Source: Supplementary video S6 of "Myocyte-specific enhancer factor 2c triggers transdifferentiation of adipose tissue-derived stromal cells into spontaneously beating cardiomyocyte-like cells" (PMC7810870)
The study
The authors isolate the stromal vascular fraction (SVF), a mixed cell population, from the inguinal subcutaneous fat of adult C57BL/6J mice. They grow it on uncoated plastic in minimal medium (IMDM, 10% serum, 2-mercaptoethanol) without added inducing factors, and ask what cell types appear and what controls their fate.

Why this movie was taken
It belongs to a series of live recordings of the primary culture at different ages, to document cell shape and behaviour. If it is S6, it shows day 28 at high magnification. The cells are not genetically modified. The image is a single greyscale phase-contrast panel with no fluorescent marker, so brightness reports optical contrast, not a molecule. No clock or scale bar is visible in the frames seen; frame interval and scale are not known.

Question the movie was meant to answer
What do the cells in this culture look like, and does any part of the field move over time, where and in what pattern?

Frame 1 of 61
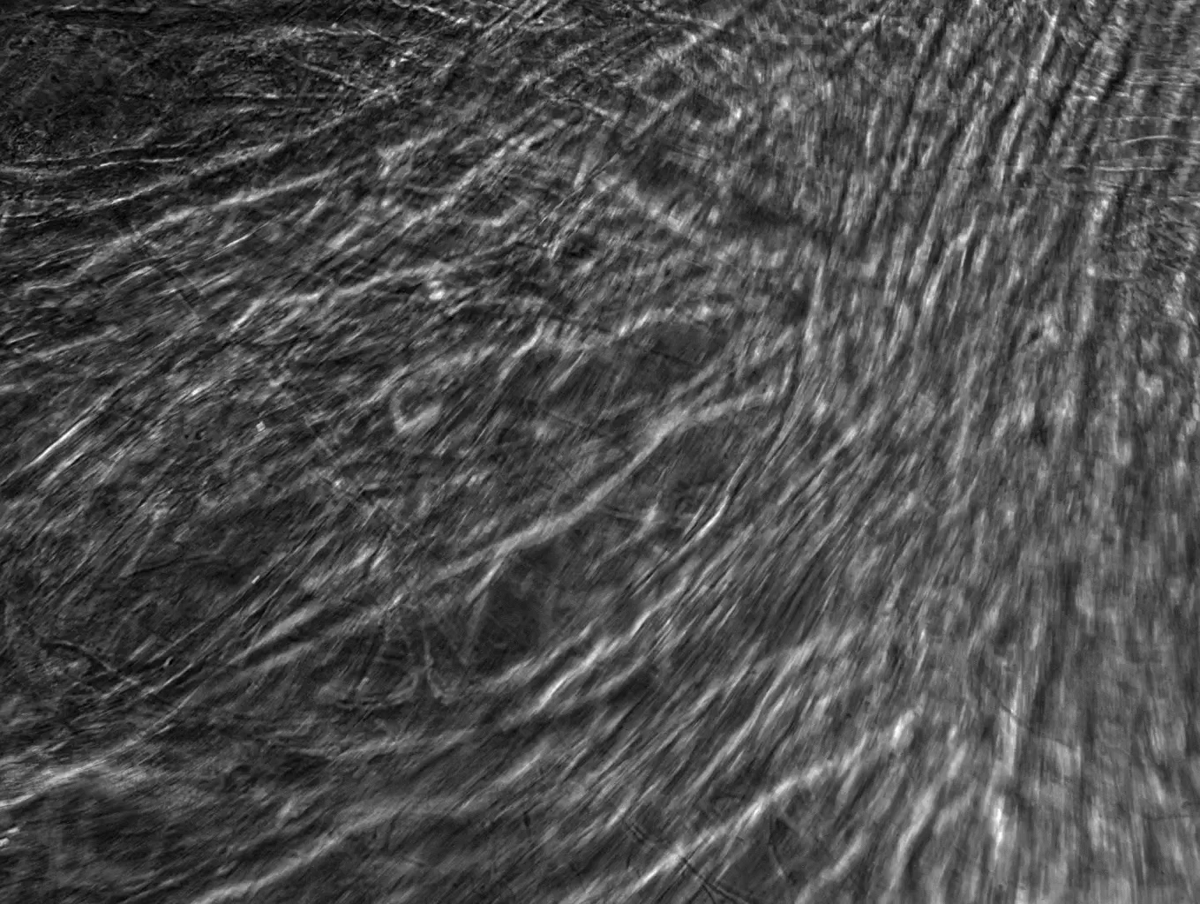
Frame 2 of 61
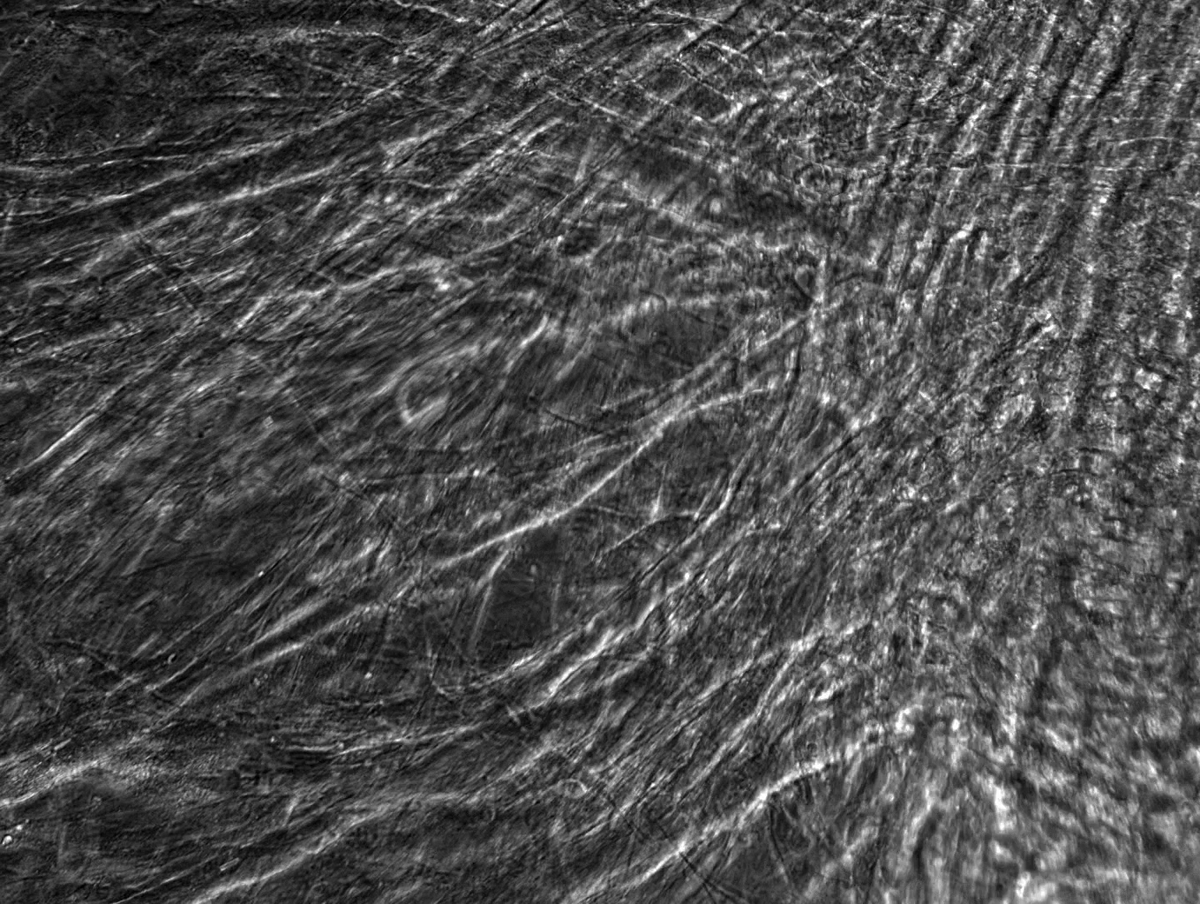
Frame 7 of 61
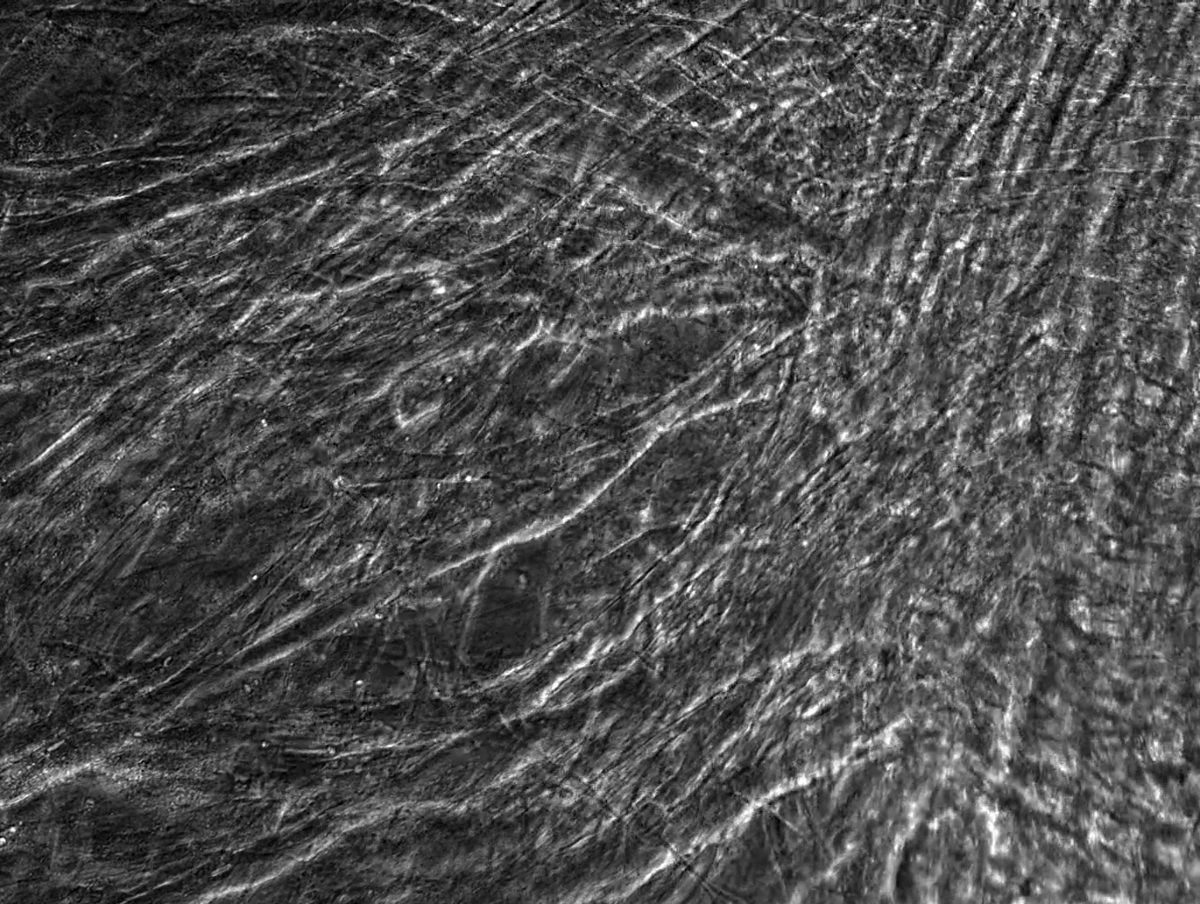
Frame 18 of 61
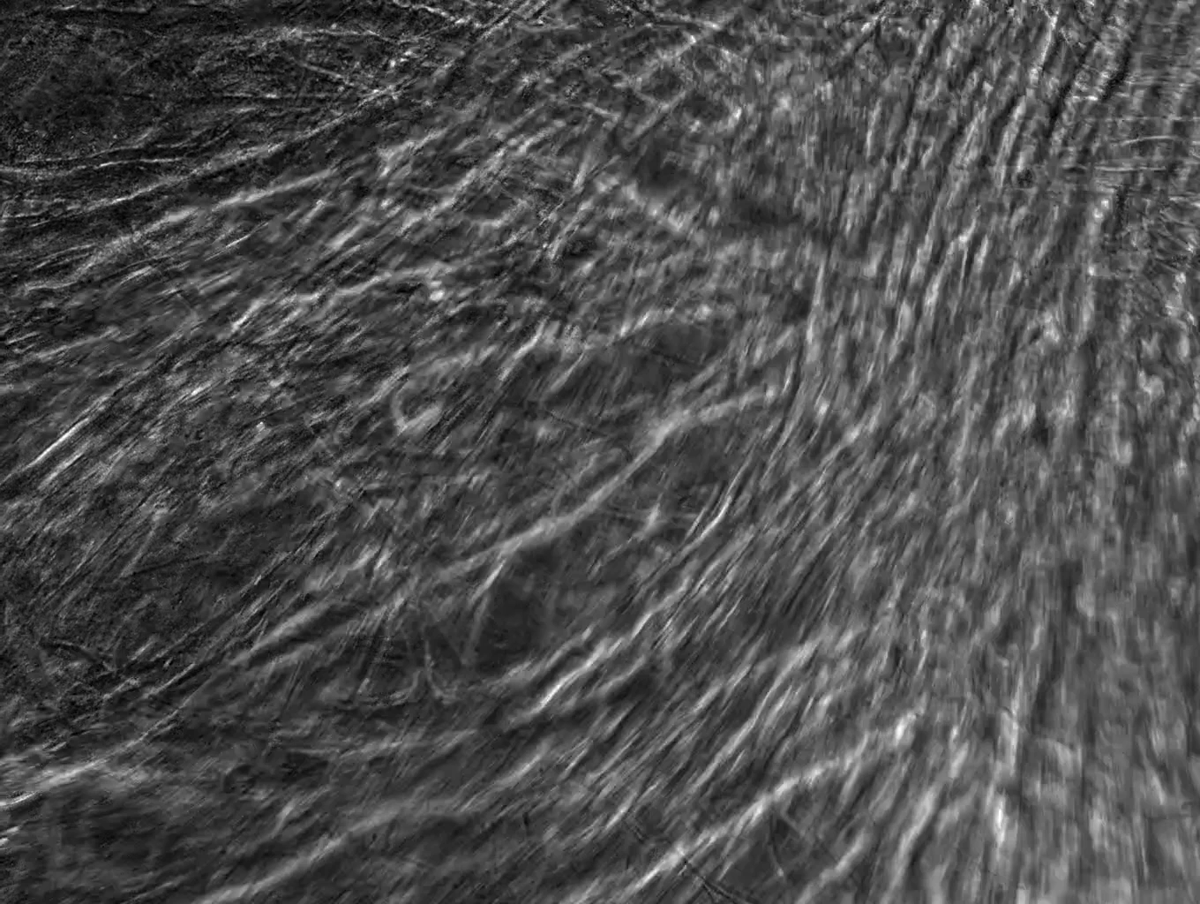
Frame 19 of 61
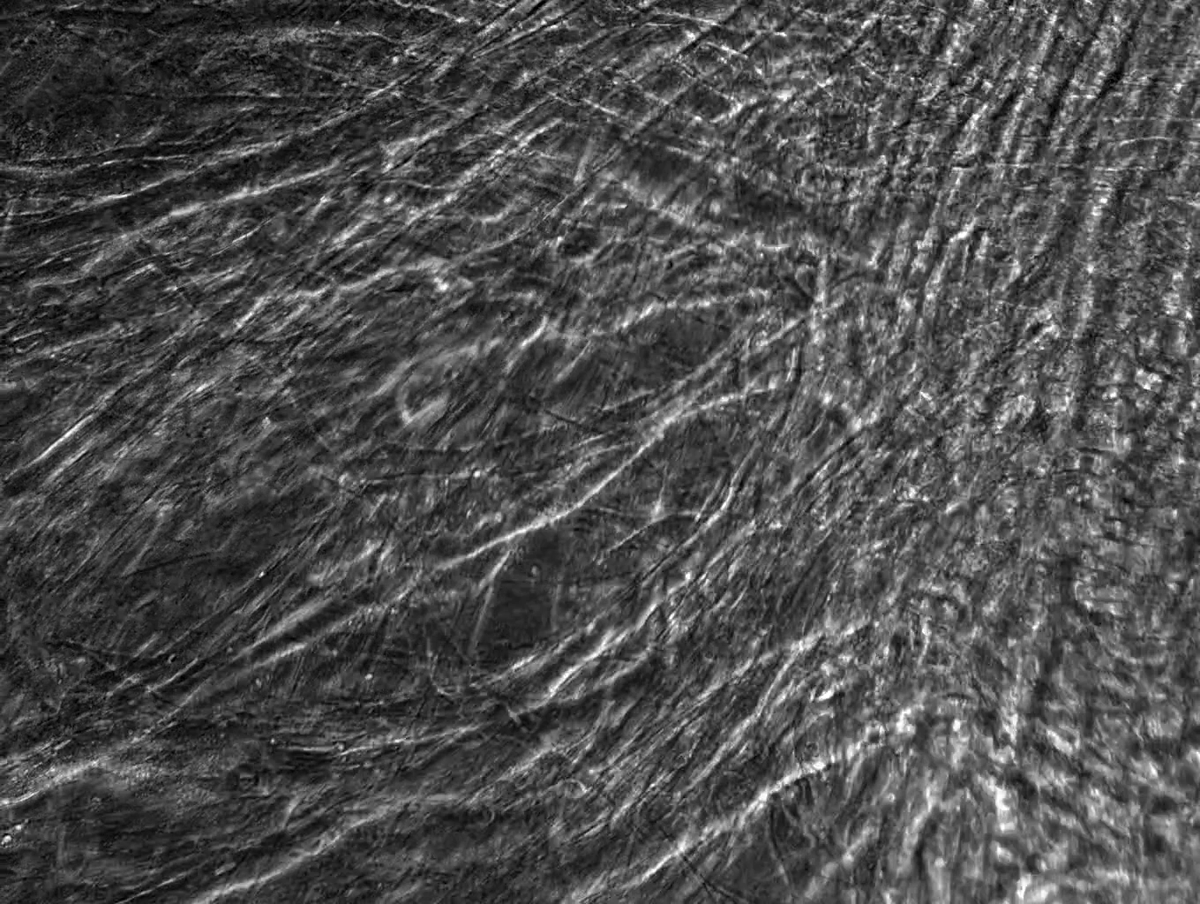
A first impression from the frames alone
An uninduced fat-derived stromal culture contains tissue that repeatedly twitches without a described stimulus. Frames show eight fast pulls (already under way at frame 1, then around 18, 24, 34, 47, 53, 56 and 60). Each follows the same route toward the straight bundles and is followed by a slower return to the same rest position. Stromal traction and migration are normally far slower and do not reverse repeatedly, so excitable muscle-like cells are the best inference. The background describes fat stroma grown without inducing factors, so a contractile fate covering a large part of the field is notable. Spontaneously beating tube-shaped cells are known from other mouse SVF cultures (PMC4206990), which lowers the novelty. Muscle type and origin cannot be read from this movie: progenitor conversion, mural cells and carried-over muscle progenitors all remain possible.

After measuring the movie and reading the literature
Fat-derived culture beats, as the paper reports
A month-old culture of mouse fat cells pulls eight times in this clip and relaxes between most pulls, and this spontaneous muscle-like beating is exactly what the source paper reports and characterises.

The tests that would prove cause and origin (blocking myosin, removing calcium, staining this colony, tracing lineage) cannot be run on a movie, and I did not find them in the parts of the paper read. What follows is about motion, in one field of one culture.

The tissue beats. Dense motion tracking finds eight pulls, peaking at frames 3, 20, 26, 35, 48, 53, 56 and 60. The same method recovered artificial shifts of up to 26 pixels correctly. The flank moves 22-26 pixels along the straight bundles, the granular zone up to 29, the dark top-left corner about 5. All eight maps follow the same route: correlations are at least 0.95 after shared motion is removed. The return to rest is seen in six of eight; the second pull is overtaken by the third, and the eighth is cut off by the end of the file. "Each" pull returning is therefore slightly too strong.

This is not a shaken dish or a focus jump. Displacement is graded, and in the low-magnification movie of apparently the same colony a cell-free patch stays still. Repeated activity appears in all five other movies opened, though in S7 it is weak and local. Some frames are smeared and late beats fall faster per frame, so I give no rate.

The muscle-like interpretation is right, but not new. The field is Fig. 1d and the file's title is "beating SVF on day 28". Spontaneous beating without induction is the paper's central claim. On sister cultures it shows calcium transients, action potentials and an isoproterenol response, striations, troponin T and connexin 43, and no beating colonies from passaged cells. PMC4206990 and PMC5290532 described beating SVF cells earlier.

Two questions stay open. Origin and identity: MyoD1 marks most troponin-positive cells at day 14 and skeletal-muscle pathways rank high in beating clusters, so muscle progenitors carried over with the fat are not excluded. Coupling: the left strands stay pulled when the flank relaxes at frames 23 and 55, and move alone at frames 42-44 and 59. That speaks against one fully synchronous unit, but it is one movie without calcium, the driver may lie outside the frame, and partial synchrony is already in print.

Verdict: real, correctly interpreted, and already the subject of the source paper.

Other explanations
1. Stage, dish or medium disturbance. Against: graded route-specific displacement, a still cell-free patch in S5, left strands moving while the flank rests. About 1%.
2. Focus, codec or splicing artefact. For: a few smeared frames and faster late falls. Against: the same flow map in 8 of 8 pulls and similar motion in other files. About 1% for the motion itself; uneven timing remains possible.
3. Slow stromal traction or migration. Against: reversal within a few frames in a movie stated to be at unaltered speed. Below 1%.
4. Skeletal-type myotubes or carried-over muscle progenitors. For: MyoD1 in 81% of cTnT+ cells at day 14, skeletal pathways in the beating group, and myogenin+ cells in SVF clusters in PMC4206990. Against: day 28 cTnT+ beating cells mostly lack MyoD1 and the MyoD1+ cluster shown did not beat; beating cells in PMC4206990 stop without external calcium. About 25-30% for part of the tissue. This is a rival for identity and origin, not for beating.
5. Smooth-muscle or mural cells. Against: striations and cTnT in sister cultures. About 2%.

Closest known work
Nearest is the source itself, PMC7810870 (opened): same movie, same claim; nothing is left as new about the beating.
PMC4206990 (opened by passages): mouse SVF; thick multinucleated tube-shaped cells beat spontaneously, partly in synchrony, and stop in EGTA. Differs in semi-solid medium and in separating cardiac-like from skeletal-like cells.
PMC5290532 (opened by passages): rat SVF on gelatin hydrogel beats from day 6, individual cells first, with an isoproterenol response. Differs in species and substrate.
PMC4270751 (abstract opening only): rat adipose stromal cells become cardiomyocytes in complete MethoCult medium.

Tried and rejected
Block phase correlation jumped to wrong matches during large pulls and was replaced by dense flow. The first flow run gave no output. Raw map correlation was replaced by the mean-removed value. Beat rate in Hz is not given because dropped frames cannot be excluded. Whole-frame differencing misses S1 and S7, so hot-spot traces with quiet-spot thresholds were used. Searches for a direct test of skeletal-muscle origin found none.

